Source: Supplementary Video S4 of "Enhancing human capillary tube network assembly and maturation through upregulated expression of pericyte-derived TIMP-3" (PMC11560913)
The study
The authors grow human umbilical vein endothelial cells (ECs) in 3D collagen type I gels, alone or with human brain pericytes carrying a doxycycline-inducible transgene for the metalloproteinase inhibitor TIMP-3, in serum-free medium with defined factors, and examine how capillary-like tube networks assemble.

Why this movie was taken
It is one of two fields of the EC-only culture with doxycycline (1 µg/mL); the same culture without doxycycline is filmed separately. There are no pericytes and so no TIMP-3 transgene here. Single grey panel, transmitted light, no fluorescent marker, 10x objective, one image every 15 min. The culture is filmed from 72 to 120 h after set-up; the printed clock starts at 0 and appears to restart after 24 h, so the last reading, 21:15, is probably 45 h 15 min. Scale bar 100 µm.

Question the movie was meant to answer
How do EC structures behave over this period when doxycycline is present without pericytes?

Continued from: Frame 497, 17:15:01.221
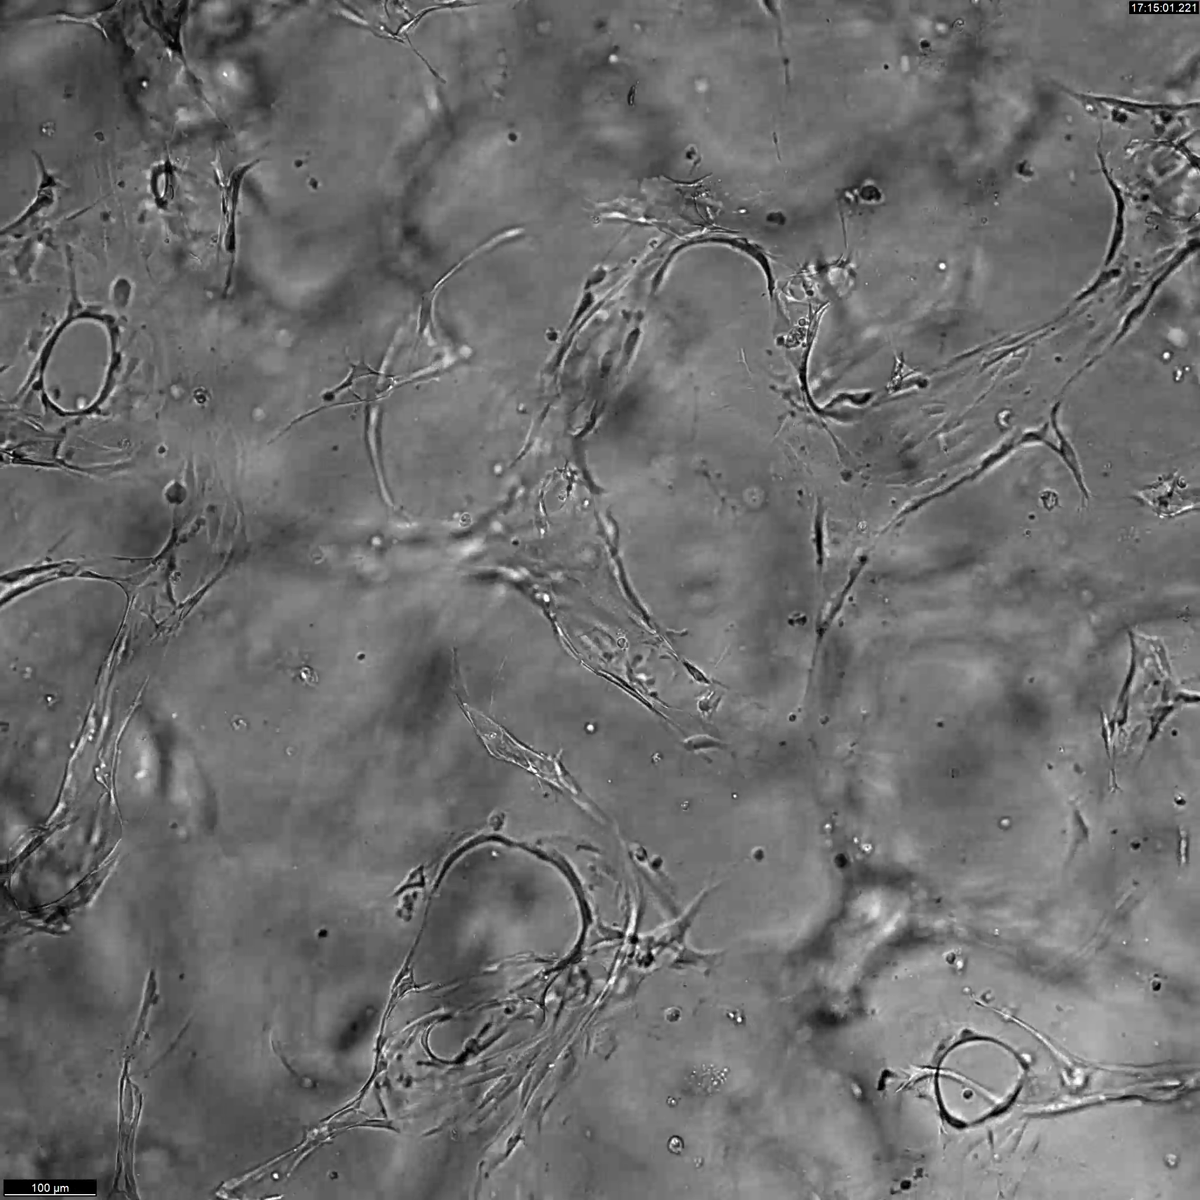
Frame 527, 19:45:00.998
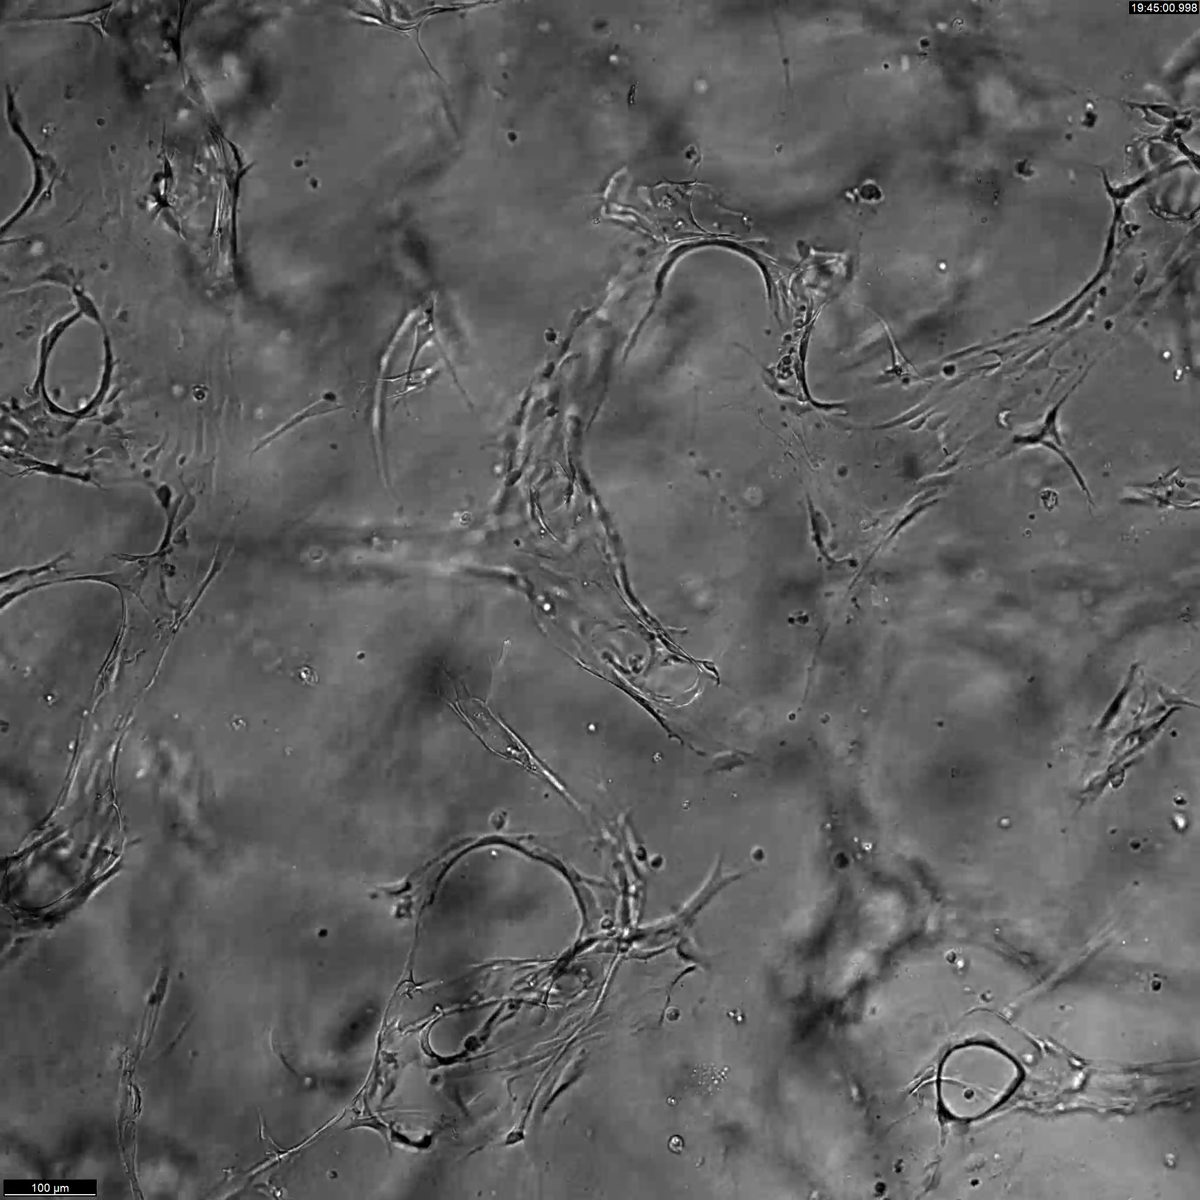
The ECs consolidate the central branch while long spans around it break into separate cells. Along the branch, cells draw together into a more continuous, broadly parallel-edged segment. Its two lower strands become bridged by a rounded edge within about 75 minutes, while the outer strand probes past it. Shared tension or lumen formation could explain this, but the earlier rounded end frayed, so a stable tube is not established.

The right-hand continuous line fails: its fork draws into a three-armed cell, leaving short pieces behind, as adhesion failure and contraction would produce. The spindle's curved process withdraws and one arm separates. Late on, the smooth hook shortens and parts from the long cord, weakening the case for a lasting junction there.

Near the right edge, the angular space collapses as its walls align. The lower-right loop loses most of its crossing process yet keeps a firm, more angular rim; the left oval narrows but persists. The lower network extends its right tip and a new foot. Under doxycycline, ECs remain invasive, with rims still outlasting spans.

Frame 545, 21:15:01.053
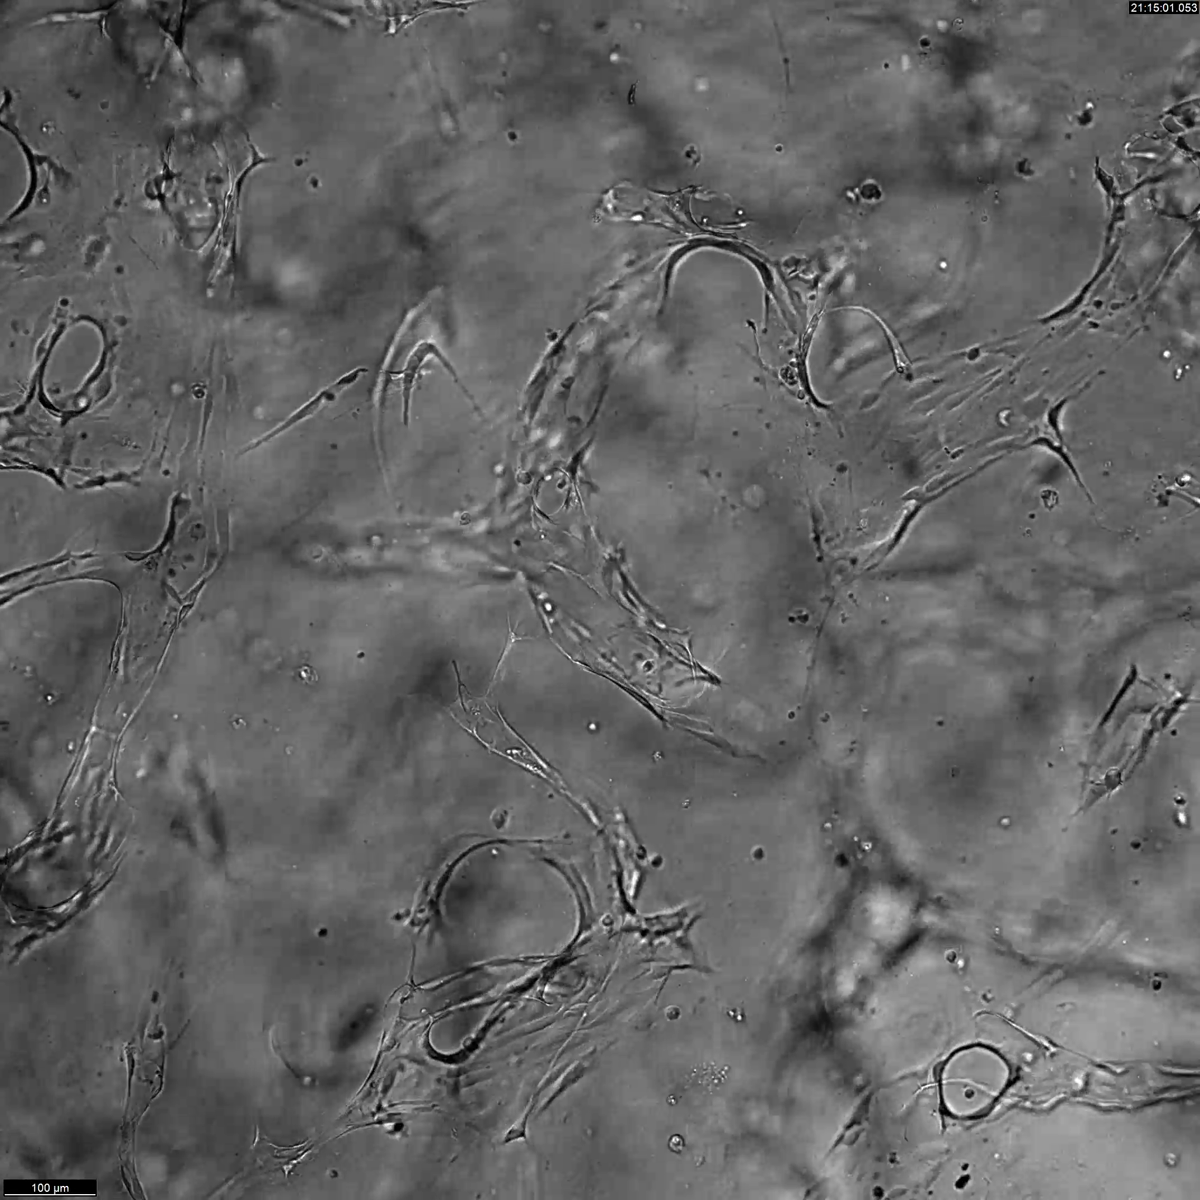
The ECs end the recording still exchanging links. On the right, the three-armed cell and the pieces left behind it gradually realign into one continuous cord, so the failure I described was temporary. Beside the central network's right wall, a thin process thickens into a smooth arch late in the interval, nearly enclosing a new space, as cells aligning under tension would do. The upward sprout from the lower network splits into two fine, probing arms.

Losses continue too. The central branch's rounded bridge disappears in about the last half hour, again arguing against a stable closed tube. The lower network's right tip recoils around mid-interval into a compact, spiky end, its lower-left foot withdraws, and the arched rim thins at its upper right. The left oval and lower-right loop keep their rims but draw them inward, each losing roughly a sixth to a fifth of its enclosed area in these 90 min.

Without pericytes, doxycycline-treated ECs thus remain invasive to about 117 h, with fragile links but no general regression; whether the drug modestly alters this requires the drug-free movie.

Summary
Endothelial cells probably build and revise this network by actin-driven probing, proteolysis of collagen and actomyosin pulling on adhesions. At 72 h they already formed partly joined cords and loops. In the first 24 h, tips extended, touched and recoiled within hours. The parallel-edged cord had formed by 08:30, later parted, and then regained contact only for an hour or less at a time. A small loop below the central network repeatedly closed and reopened.

Cells kept rounded rims longer than spans: the left oval and the lower-right loop, both enclosed by 12:45 on the first day, lasted to the end while steadily tightening. On the second day, cells first merged the central network around one large loop (09:15), then drew part of it into a broad branch (14:30, about 38.5 h) whose end never closed stably. By 21:15 (about 45 h), cells were still sprouting and relinking, but the focal plane held fewer thin cords and broader segments. In-focus cell texture covered only about 5-10% less of the field than at the start once brightness is allowed for, so this is coarsening rather than collapse. Lumens were never established.

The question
With doxycycline and no pericytes, endothelial cells stay viable, motile and able to form multicellular structures through about 117 h, but many links are short-lived. Comparing 00:00 and 08:30 shows extension and relinking; 01:45, 14:30 and 21:15 of the second day show persistent but shrinking loops, broadening segments and fewer fine spans. The movie answers clearly how these structures behave in this field, and shows that invasion continues without general collapse in doxycycline. It answers only partly whether the drug is neutral: a modest effect on stability, width or proteolysis needs the drug-free movie, replicate fields and measurements, especially as 1.6 µg/mL already reduced network mesh area in bovine endothelial cells on Matrigel (PMC11994896). One focal plane also limits any judgement of net network loss.

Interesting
First, closed loops shrink. The lower-right loop falls from about 17,700 µm² (12:45, first day) to 13,800 (01:45) and 4,800 (21:15), roughly 150 to 80 µm across, and the left oval from about 13,000 to 4,900 µm². A third loop, at upper left, shrinks from about 13,000 µm² at the start to under 1,000 by the middle of the second day. Cells might close them by actomyosin purse-string or inward spreading. Shrinkage is clear, mechanism uncertain. Test with live actin and myosin reporters, blebbistatin and rim ablation.

Second, small bodies inside the two persistent loops shift by no more than a few µm over many hours while the rims close by tens of µm, until a rim overtakes one of them. This argues against bulk gel contraction and suggests that the loops enclose collagen rather than fluid lumen. Moderately sure; test with embedded beads, collagen reflection imaging and optical sections.

Third, segments broaden as thin spans disappear, for example in the central network and on the right, and the shrinking loops may be the other face of this widening. In related cultures, tubes made by endothelial cells alone progressively widen and shorten, whereas pericytes keep them narrow (PMC9441561), so the trend fits missing pericytes and need not reflect doxycycline. Moderate confidence, because focus changes and tubes cannot be told from sheets. Test with confocal width and lumen measurements, with and without doxycycline, pericytes or recombinant TIMP-3.

